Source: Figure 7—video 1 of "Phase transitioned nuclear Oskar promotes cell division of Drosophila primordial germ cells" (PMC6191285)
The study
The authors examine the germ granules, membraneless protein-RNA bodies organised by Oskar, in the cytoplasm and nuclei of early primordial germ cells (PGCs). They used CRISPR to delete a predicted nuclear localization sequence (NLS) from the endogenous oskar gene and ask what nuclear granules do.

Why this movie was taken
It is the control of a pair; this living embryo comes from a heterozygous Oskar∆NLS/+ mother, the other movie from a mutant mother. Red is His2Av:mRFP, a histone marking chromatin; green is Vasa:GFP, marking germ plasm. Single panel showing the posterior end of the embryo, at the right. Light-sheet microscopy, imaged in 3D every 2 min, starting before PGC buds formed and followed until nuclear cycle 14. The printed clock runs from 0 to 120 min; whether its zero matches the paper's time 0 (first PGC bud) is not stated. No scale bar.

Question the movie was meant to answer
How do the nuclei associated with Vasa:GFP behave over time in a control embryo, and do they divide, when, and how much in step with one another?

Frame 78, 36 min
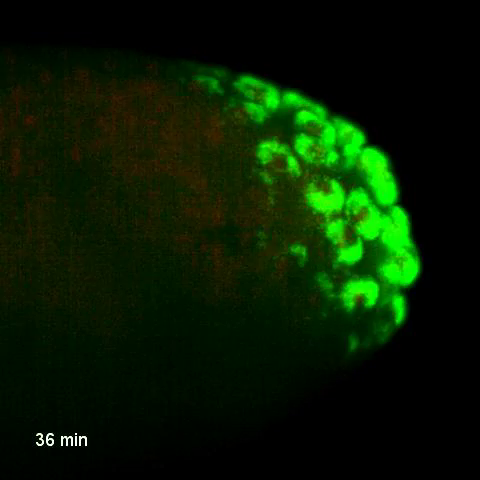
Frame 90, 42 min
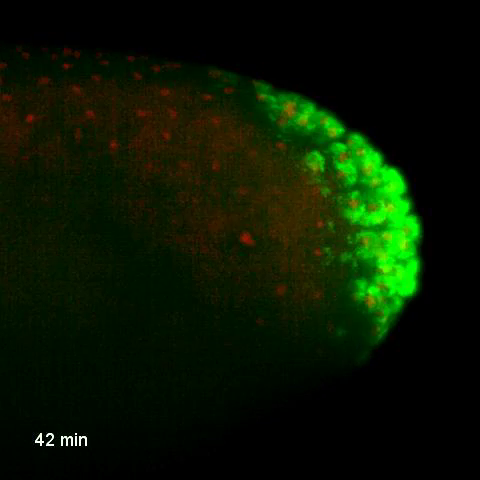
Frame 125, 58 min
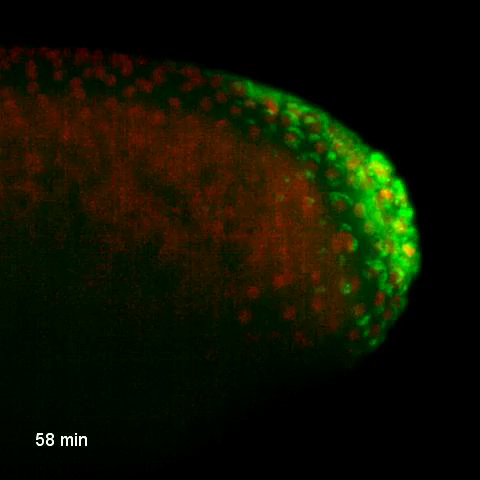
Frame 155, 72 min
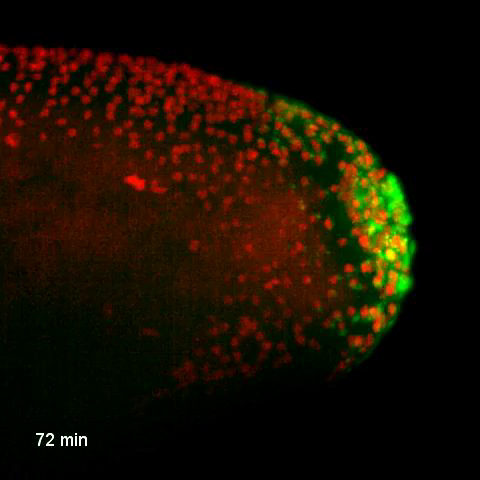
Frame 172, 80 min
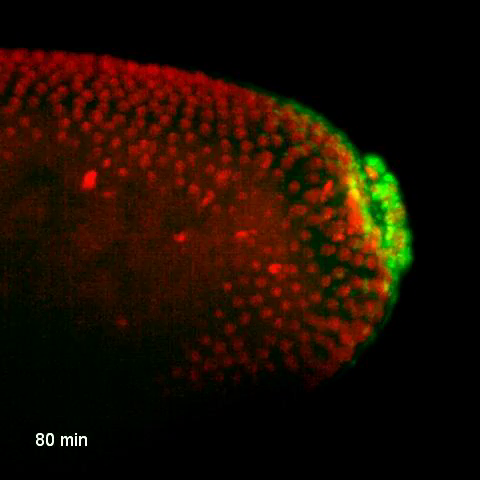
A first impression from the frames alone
Mitotic timing may be graded by Vasa content or distance from the pole, not a simple PGC/soma switch. Frames: at 40 min Vasa-rich and Vasa-free nuclei both show condensed bars. At 50 min chromatin is compact in anterior Vasa-free nuclei, partly condensed in several nuclei with Vasa crescents, and diffuse in the outermost Vasa-rich cells. At 66-68 min nuclei beside the germ plasm again lag those a short way ahead. Known: PGCs leave the somatic rhythm, and mitotic waves often start at the poles, which predicts early rather than late condensation beside the pole. Inference: a delay that includes syncytial nuclei would need a local influence as well as closure of PGC membranes, such as granules, local nuclear density or maternal RNAs. Depth-dependent detection could imitate part of the gradient.

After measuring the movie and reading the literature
Outer germ cells divide slightly after their neighbours
In one control fly embryo the outermost future germ cells lagged the body nuclei by about one 2-minute frame in two successive mitoses, which is a known kind of separation, and the movie cannot settle whether nuclei beside them are delayed in proportion to their germ plasm.

What would decide this is missing: a membrane marker, 3D tracks and faster sampling. The movie is one projected embryo with a real time point every 2 minutes, so cause is untested and what follows is timing only.

Flies set aside future germ cells at the posterior while the other nuclei go on dividing in shared cytoplasm. The first reader proposed that mitosis is delayed in a gradient, by Vasa or closeness to the pole, reaching nuclei outside the germ cells.

At 40-42 minutes there is no lag: 8/9 outer nuclei, 28/33 neighbours and 11/14 Vasa-free rim nuclei are compact at 42. The same measure therefore works in germ cells, and the imaging does not by itself delay the pole. At 50 minutes three states coexist by eye, and condensation spreads outward by 54. At 54, 3/14 outer nuclei are compact against 30/42 neighbours and 8/19 Vasa-free. At 70 minutes it is 0/11 against 34/46 and 9/17. The outer lag of about one frame is thus seen in two of three mitoses counted, and it survives moving the group borders. Calling these nuclei cellularised germ cells is inference.

Is it also a slope? On entry to the last mitosis neighbours are not late: 11/38 against 4/16 at 66 minutes, 12/38 against 2/15 at 68. On leaving they are: 15/35 against 1/14 still compact at 72, and 30/42 against 8/19 at 54 (p=0.02 and 0.045, uncorrected). The 72-minute excess comes from ventral and inner nuclei; dorsal shoulder nuclei, with equal Vasa at 70 minutes, give 0/7. That favours place over Vasa. Yet sorted by Vasa alone, contrast peaks at 68, 70, 72 and 74 minutes, and within neighbours area rises with Vasa at 54, 56, 66, 68 and 70 minutes, as it does within outer cells at 50, 54 and 72. Some of those times are largely outside mitosis, so overlap or bleed-through may contribute; pooling all non-outer nuclei removes the trend. Vasa-free rim nuclei show no consistent dependence on distance from the pole.

The mutant embryo hides germ-cell chromatin; its Vasa-free neighbours show no clear delay at 40-42 minutes.

The source paper states that cellularised germ cells lose synchrony with soma and plots only counts of Vasa-positive nuclei, some possibly uncellularised. I conclude that the outer lag is a known kind of event, that a step is somewhat more likely than a slope (about even odds against all rivals together), and that a neighbour delay on mitotic exit is open.

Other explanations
1. Germ plasm delays nuclei in proportion to dose, including uncellularised ones (about 20%). For: Vasa-class peaks 68, 70, 72, 74 min; within-group correlations and late neighbour exit. Against: no neighbour delay on entry, equal Vasa but different exit in the two shoulders, null when all non-outer nuclei are pooled.
2. Mitotic wave reaching the posterior or ventral side later (about 25% as the main cause of neighbour differences). For: patch of early face nuclei at 66 min, ventral but not dorsal late exit. Against: Vasa-free rim shows no consistent angle trend: contrast rho -0.37, 0.56, -0.27, 0.10, -0.45, 0.03, -0.19; area rho mostly n.s., but 0.65 at 40 and -0.63 at 72. The 72 min sign means nuclei farther from the pole were more compact.
3. Depth, overlap and haze (contributes, cannot be the whole). Over yolk only bright nuclei show. Against as the whole: same measure finds 8/9 outer nuclei compact at 42 min.
4. z-scan order within 2 min. Could shift face against rim. It does not easily give a germ-cell lag that is absent at 40-42 min.

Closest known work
Nearest opened: PMC6191285 (source): same loss of synchrony between cellularised PGCs and soma; differs in not measuring lag or neighbours. What is left as new is only the size of the lag here (about one frame) and an unsettled question about neighbours.
PMC3813724 (opened, passages): metaphase and anaphase fronts move from each pole, not always starting together; no PGCs in passages read.
PMC9812407 (opened, passages): PGCs exit the cycle while somatic nuclei go on with rapid synchronous divisions; no lag measured there.
PMC4542285 (opened, passages): PGC formation; nothing on this timing in passages shown.
PMC3616919 (search opening only): waves from the poles after cycle 8.
Su et al. 1998 and Foe and Alberts 1983: cited by the source, not opened.
Ten searches of open papers gave no Vasa-graded mitotic delay.

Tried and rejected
Whole-field spot contrast by Vasa class: swamped by peaks on yolk haze. Percentile map by angle and depth: overlap-limited. Contrast against Vasa at single times: positive at 52, 54, 72 min because germ-cell spots are brighter, not a timing test. Contrast centroids: 52.65, 52.66, 53.00, 53.20 at the 50-54 min mitosis with overlapping CIs, and 71.28, 71.15, 71.88, 72.57 at 68-72 min, also largely overlapping at the top class. Vasa-free nuclei by distance to germ plasm: area 69 px within 15 px v 50-60 beyond at 68 min, and 76-70 v 50-61 at 66, favouring a neighbour lag, but haze hides distant uncondensed nuclei; 35 v 28-46 at 70. Mutant neighbours: area at 40 min 66 v 55-62 farther out; at 42 42 v 36-52; at 44 79 v 49-65, i.e. larger near the germ cells, compatible with earlier decondensation. My earlier conclusion that the gradient is unsupported was too strong; checks moved it to cannot tell.

